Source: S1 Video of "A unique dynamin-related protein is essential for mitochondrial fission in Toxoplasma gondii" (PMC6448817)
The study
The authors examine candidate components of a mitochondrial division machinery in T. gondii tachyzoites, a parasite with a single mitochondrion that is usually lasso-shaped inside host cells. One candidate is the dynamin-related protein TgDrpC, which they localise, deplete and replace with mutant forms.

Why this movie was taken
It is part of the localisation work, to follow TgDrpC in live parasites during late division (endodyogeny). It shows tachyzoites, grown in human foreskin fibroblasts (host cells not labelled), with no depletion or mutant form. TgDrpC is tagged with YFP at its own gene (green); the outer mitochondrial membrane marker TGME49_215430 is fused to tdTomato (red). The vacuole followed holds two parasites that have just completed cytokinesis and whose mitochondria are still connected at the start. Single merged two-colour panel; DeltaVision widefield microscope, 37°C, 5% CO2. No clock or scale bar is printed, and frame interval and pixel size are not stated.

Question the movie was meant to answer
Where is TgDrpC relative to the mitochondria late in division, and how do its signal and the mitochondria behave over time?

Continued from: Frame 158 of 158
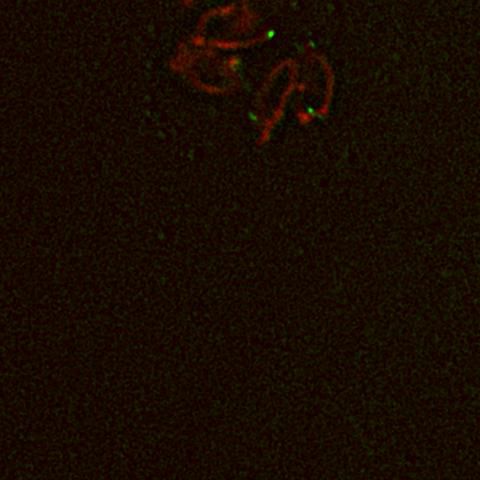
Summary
In Toxoplasma, each daughter's single mitochondrion must be parted from its sister's late in division. Here two looped mitochondria start joined by a thin bridge at their converging, probably basal ends. TgDrpC forms discrete puncta: one or two at the bridge from frame 1 on, others beside the opposite, thick ends. The bridge repeatedly drops out of view and returns (for example by frames 32, 49, 61, 69 and 89), so most gaps were probably tilt or defocus. Its dimmest stretch stays near 15 to 25% of the loops' brightness, without steady thinning, and it can be traced at most time points up to 119. Nothing crosses at 121 to 125; the loops touch or overlap at 126, and a faint arch returns at 127, 129 and 130. No clear arm reaches TgDrpC after that, so separation probably followed 130. TgDrpC remains at the second mitochondrion's tip. Meanwhile both thick ends extend and withdraw tails, and tubules briefly cross a loop (41, 60, 113 to 115, 141 to 143), without clearly shedding fragments. No clock is printed, so these are frame numbers, not durations.

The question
The movie answers this partly. It clearly shows TgDrpC as puncta near mitochondria, including at the link between sisters: on it at frames 4, 8 and 32, beside it at 61 and 80, on the first mitochondrion's side at 83 to 87, and at the second strand's tip from 95. The site keeps TgDrpC throughout. Its signal fluctuates and roughly halves by 73 to 96, recovers partly at 97 to 108, then declines again; the brighter thick-end spots are saturated, so bleaching cannot be excluded. No rise accompanies the loss of the bridge. The mitochondria go from joined (4, 61, 100, 116) to probably separate (after 130), though repeated false gaps and remaining haze make this uncertain. Constriction, the moment of cutting and its cause are not shown. TgDrpC lacks two domains that dynamins normally use to assemble (PMC8406264), so ring formation cannot be assumed. With no depletion or mutant here, the movie supports location at a plausible fission site, not a requirement for fission.

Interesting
Thick-end TgDrpC often sits beside the membrane marker (61, 96, 115), persisting while tails change. It may mark micropores, endocytic sites mostly in the apical half where DrpC joins K13 and positions stayed constant for at least 48 min (PMC10105704). The steady spots fit; the first parasite's roaming spot, clear of the membrane at 29 and 48 and joined to its partner by 59, does not. I am confident of the offset, but not of the identity. Three-dimensional imaging with K13 would test it.

The bridge often carries two TgDrpC signals, one on the crest and one outside it (55 to 58, 62 to 65, 75 to 80, 88 to 89). The outer one may be tethered to the basal pole. I am moderately sure of the pattern, given widefield depth and channel delay. Fast simultaneous imaging with a basal-complex marker such as MORN1 would help.

Mitochondrial tails lengthen and vanish within a few frames (75 to 78, 93 to 96, 155 to 158). They could be probing for contacts with the parasite's pellicle, where LMF1 and IMC10 tether the mitochondrion (PMC9845740), but tilt contributes. I am moderately sure they are real. Volumetric imaging with a pellicle marker, with and without LMF1, would test this.

